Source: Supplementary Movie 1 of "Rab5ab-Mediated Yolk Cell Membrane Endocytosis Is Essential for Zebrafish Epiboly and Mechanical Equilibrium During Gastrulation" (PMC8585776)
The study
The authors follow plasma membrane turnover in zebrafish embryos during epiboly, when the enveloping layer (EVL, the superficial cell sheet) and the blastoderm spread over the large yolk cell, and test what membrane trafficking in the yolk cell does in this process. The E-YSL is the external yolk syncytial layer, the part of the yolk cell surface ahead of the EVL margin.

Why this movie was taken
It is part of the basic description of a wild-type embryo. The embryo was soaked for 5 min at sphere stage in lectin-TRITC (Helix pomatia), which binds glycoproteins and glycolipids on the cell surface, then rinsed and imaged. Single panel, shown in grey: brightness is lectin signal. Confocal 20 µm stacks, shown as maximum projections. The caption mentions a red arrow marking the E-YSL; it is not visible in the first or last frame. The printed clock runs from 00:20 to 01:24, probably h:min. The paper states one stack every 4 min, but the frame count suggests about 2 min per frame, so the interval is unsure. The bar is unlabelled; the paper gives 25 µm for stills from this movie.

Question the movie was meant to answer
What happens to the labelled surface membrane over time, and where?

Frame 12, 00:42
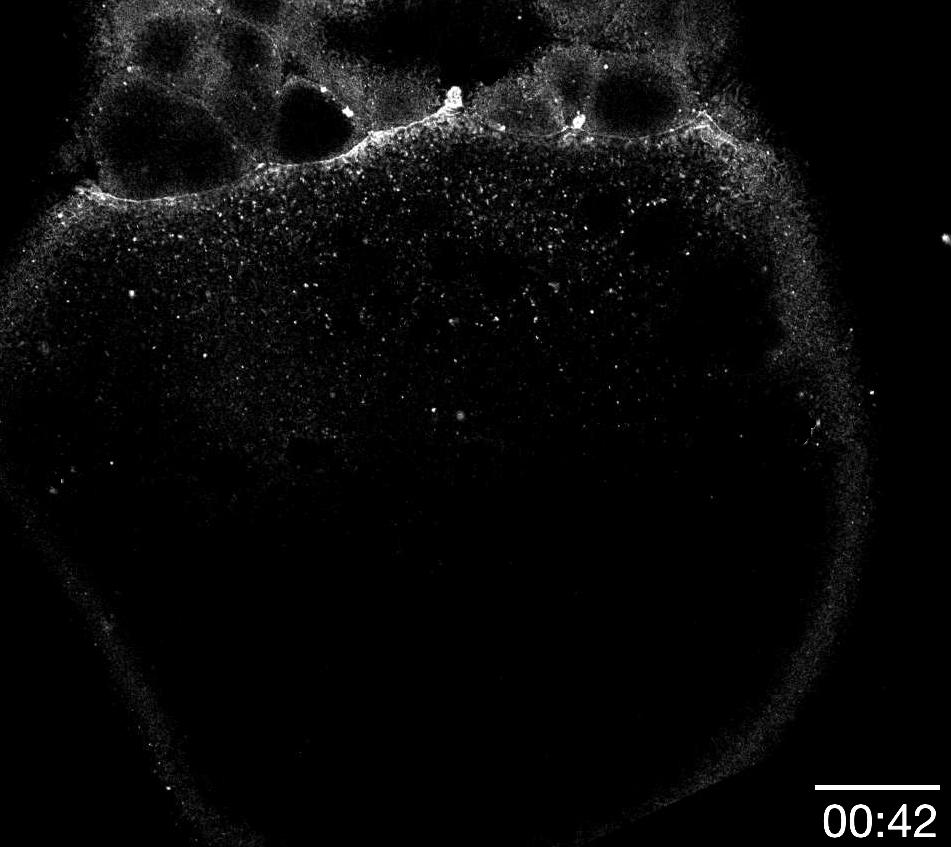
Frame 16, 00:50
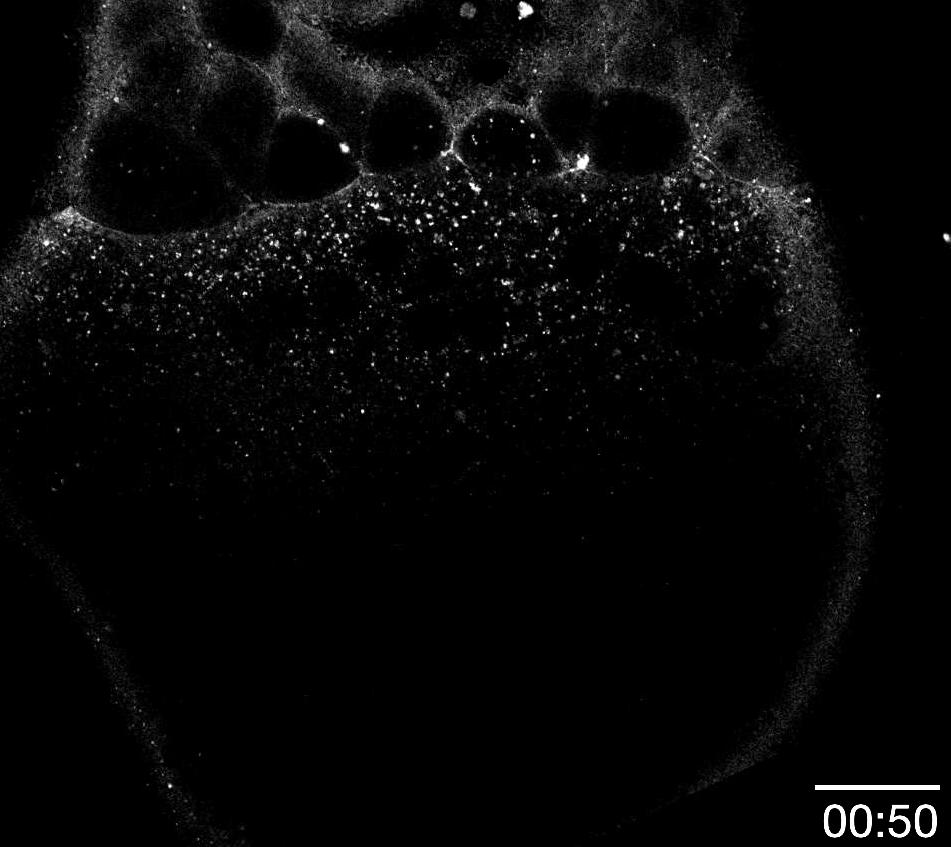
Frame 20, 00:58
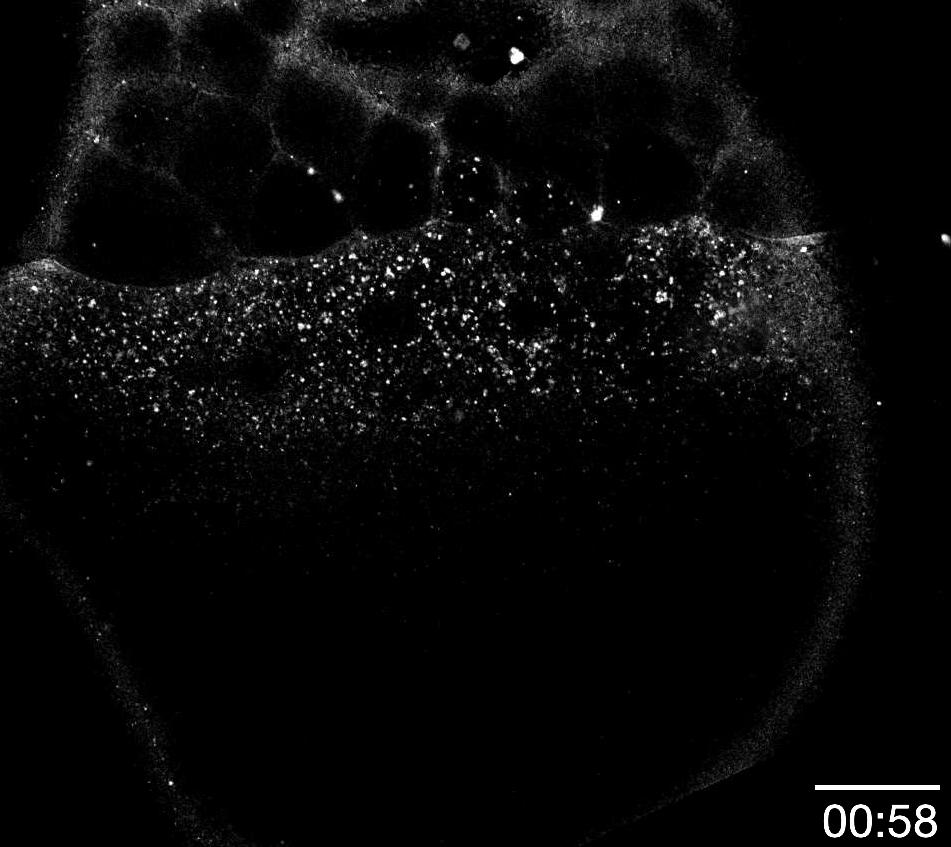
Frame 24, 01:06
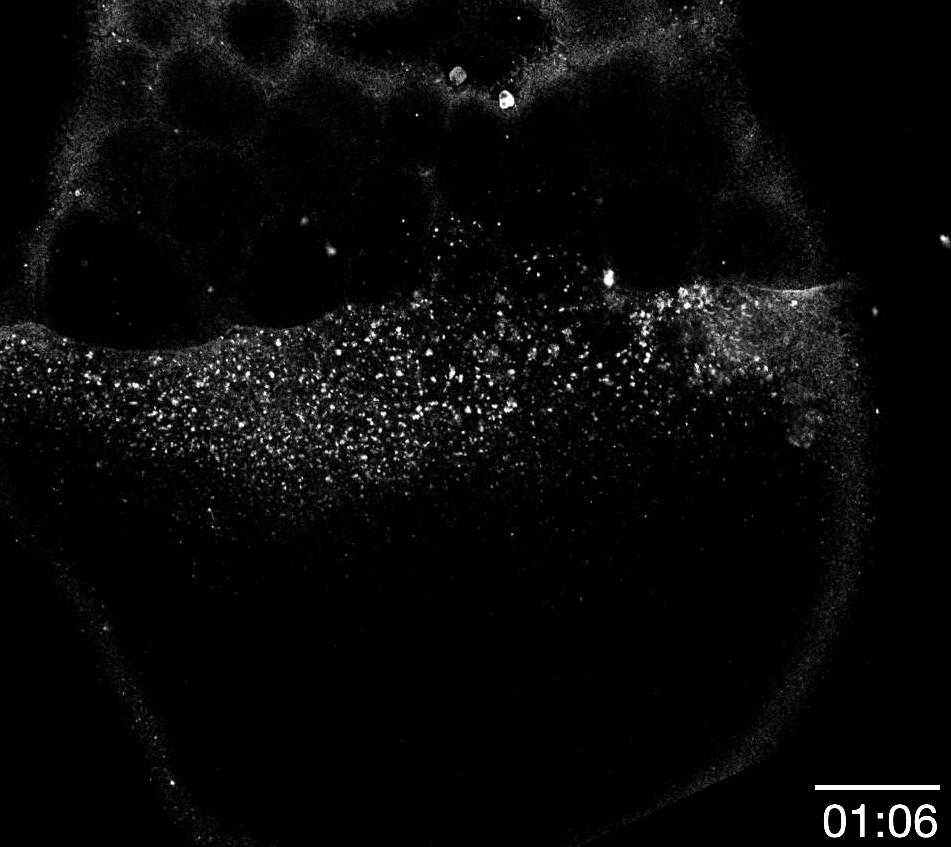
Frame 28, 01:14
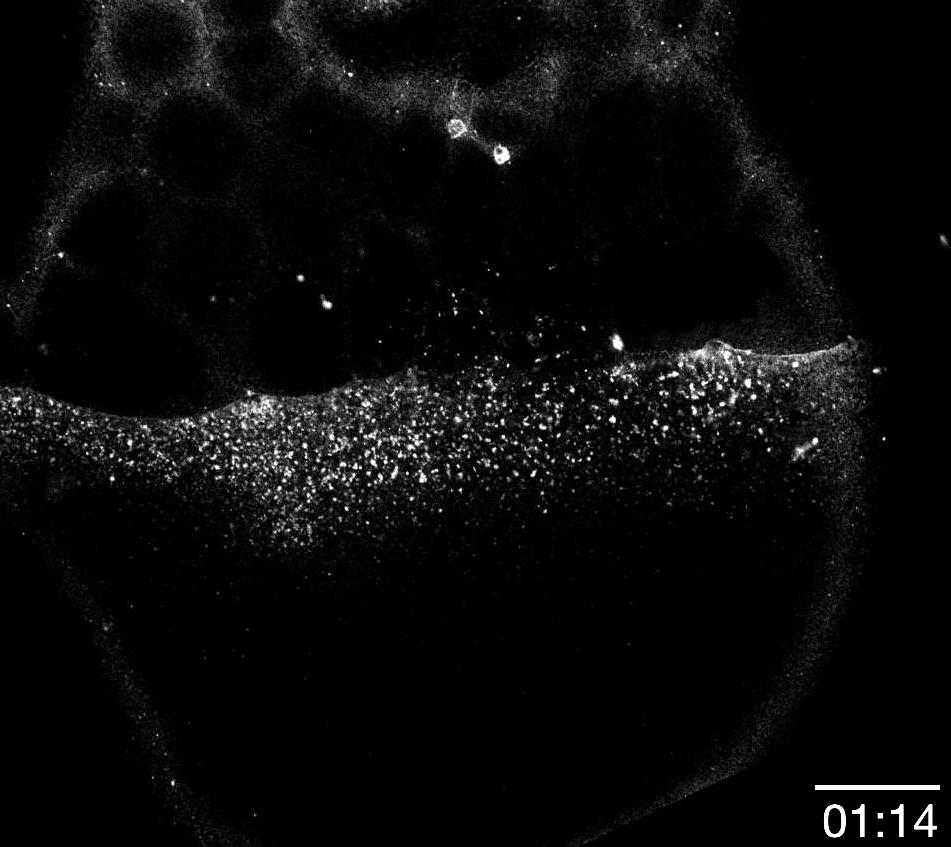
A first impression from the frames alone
Nucleus-like exclusions travel vegetally with the endosome belt. Frames: several rounded dark areas, about a third of a bar across, exclude puncta from about 00:42 onward, shift vegetally from about 00:48, and are hard to find by 01:14. Small puncta on the bare yolk at early times mostly stay in place. Knowledge: yolk syncytial nuclei lie in the E-YSL and some move during epiboly. Inference: cytoplasm, nuclei and endosomes may be carried as one body beneath surface membrane that stays nearly still until the belt arrives, so much of the belt's movement would be transport and not new uptake. Their filling by 01:14 could mean mixing, nuclei sinking deeper or nuclei passing under the blastoderm.

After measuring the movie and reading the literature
Yolk nuclei probably show as moving dark holes
In one zebrafish embryo with a dye-labelled surface, round dark holes, probably nuclei of the yolk cell, move towards the bottom of the yolk along with the band of swallowed membrane, while a surface mark further ahead stays still.

What cannot be tested comes first: the movie has one channel, no nuclear marker and no photoconversion. Nuclear identity, and how much of the endocytic belt's advance is transport, stay inferred. It is one embryo.

At the start of epiboly, lectin taken from the surface gathers in endosomes ahead of the EVL. The first reader saw rounded holes in this belt moving vegetally. They exist. At frames 12-20 they are plain by eye; in 19 of 19 hand-picked hole-frames at frames 14-18 the core is nearly empty, and they are about 0.38 bar wide.

Motion is supported early. Allowing forward and backward paths, candidates starting at frames 11, 13 and 15 fit best at +14 px per frame, near the margin's 12.5-14. Four of 16, 4 of 18 and 4 of 15 hold a persistent hole at 12-16. The others scatter, and starts at frames 17-25 show no consistent forward motion, some even backward. Hole counts also fail to beat a jittered null, a test that is blind early. Drift is not the cause: a bare-yolk spot stays put for frames 1-18.

The holes are probably nuclei. Supplementary Figure 1 of the same paper labels similar holes in this layer as yolk syncytial nuclei. Granules and chance gaps are weaker rivals.

They do not ride in one rigid body. Belt texture moves 13, 16, then 21 px per frame near the margin, slower further out, and only 2-4 at 180-260 px ahead. The 21 exceeds the margin's speed. The layer therefore appears to compress, in line with the narrowing the authors plot.

Existing contents do move forward, but endosomes also brighten, and the paper shows a bleached membrane patch consumed when the belt reaches it. The statement that much of the advance is transport is undecided.

Candidates fall to 9, 4 and 1 at frames 23, 25 and 28. Implanted empty holes are still found at frame 28, so the holes have filled, been covered or left. Crowding in projection, passage under the margin and inward movement all fit; published nuclei do recede. First visibility at 00:42 may be unmasking as haze fades.

None of three other movies gives a fair repeat. Vegetal movement of these nuclei is known, nearest in the Syne2b paper; static membrane and dark nuclei are in the source. What remains new is the joint view of probable nuclei and endosomes with a speed gradient: modest, and worth a photoconversion test.

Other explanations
1. Yolk granules or lipid droplets indenting the cortex (about 8%). For: Supplementary Figure 1 shows a granule honeycomb further vegetally. Against: isolated holes within the moving belt. Deciding test (nuclear marker) not available.
2. Chance gaps among puncta (about 7% for the set; much higher for a single candidate). For: counts do not exceed the jitter null and persistent speeds scatter. Against: sharp empty cores and an ensemble peak at +14 in three starts.
3. Drift. Against: a bare-yolk spot fixed to a few px for frames 1-18.
4. Haze loss by bleaching or focus change. Mean falls 22.9 to about 8 by frame 16. Can unmask holes, so 00:42 may not be arrival (faint holes at frame 10); does not explain their motion.
5. Microtubules pulling nuclei, with endosomes moving in parallel. Not excluded.
6. Belt advance mostly by new uptake, with carriage minor. Not excluded; supported by brightening puncta and by consumption of the bleached patch at the E-YSL.

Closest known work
Nearest: PMC8248263 (Syne2b, opened by search words): time-lapse of vegetal YSN movement at 50% epiboly; from mid-gastrula some YSN recede and none lie ahead of the EVL margin in wild type (citing D'Amico and Cooper 2001). Same: YSN go vegetally, later gone from ahead of the margin. Differs: no endosomes; later stage.
PMC8585776 (source, opened): dark nuclei in a still, endocytic belt, static membrane; no nuclear or endosome tracking seen.
PMC12912265 (Camsap2a, opened by search words): unlabelled E-YSN migrating vegetally among microtubules, and macropinocytosis ahead of the margin; joint tracking not seen in the passages read.
PMC2873407 (opened by search words): some E-YSL nuclei move inward at epiboly onset.
PMC12132318 (opened, no match for YSN terms).
Left as new: only the joint view, in one embryo, of probable nuclei and lectin endosomes moving together at epiboly onset with a speed gradient. Papers cited but not opened (Fei 2019, D'Amico and Cooper 2001, Solnica-Krezel and Driever 1994) may already show part of it.

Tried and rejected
Wide-mask void count exceeded a Poisson null (33 against 16, maximum 19, frame 13; 41 against 37 at frame 28) but the mask held sparse bare yolk. Belt-only empty-disc count did not exceed a jitter null; implants changed early counts little (22.6 to 24.6 at frame 11, 26.7 to 26.0 at frame 17), so it is blind early, but worked late (11.7 to 19.2 at frame 28). Automatic linking gave three belt tracks of 4 or more frames, 13.7-14.7 px/frame. The seeded tracker was biased forward; its listed speeds were 5.6-14.9 and not only near 13. Puncta correlation too noisy. A check returned nothing; redone as a check. Membrane over holes untestable: background clipped to zero.

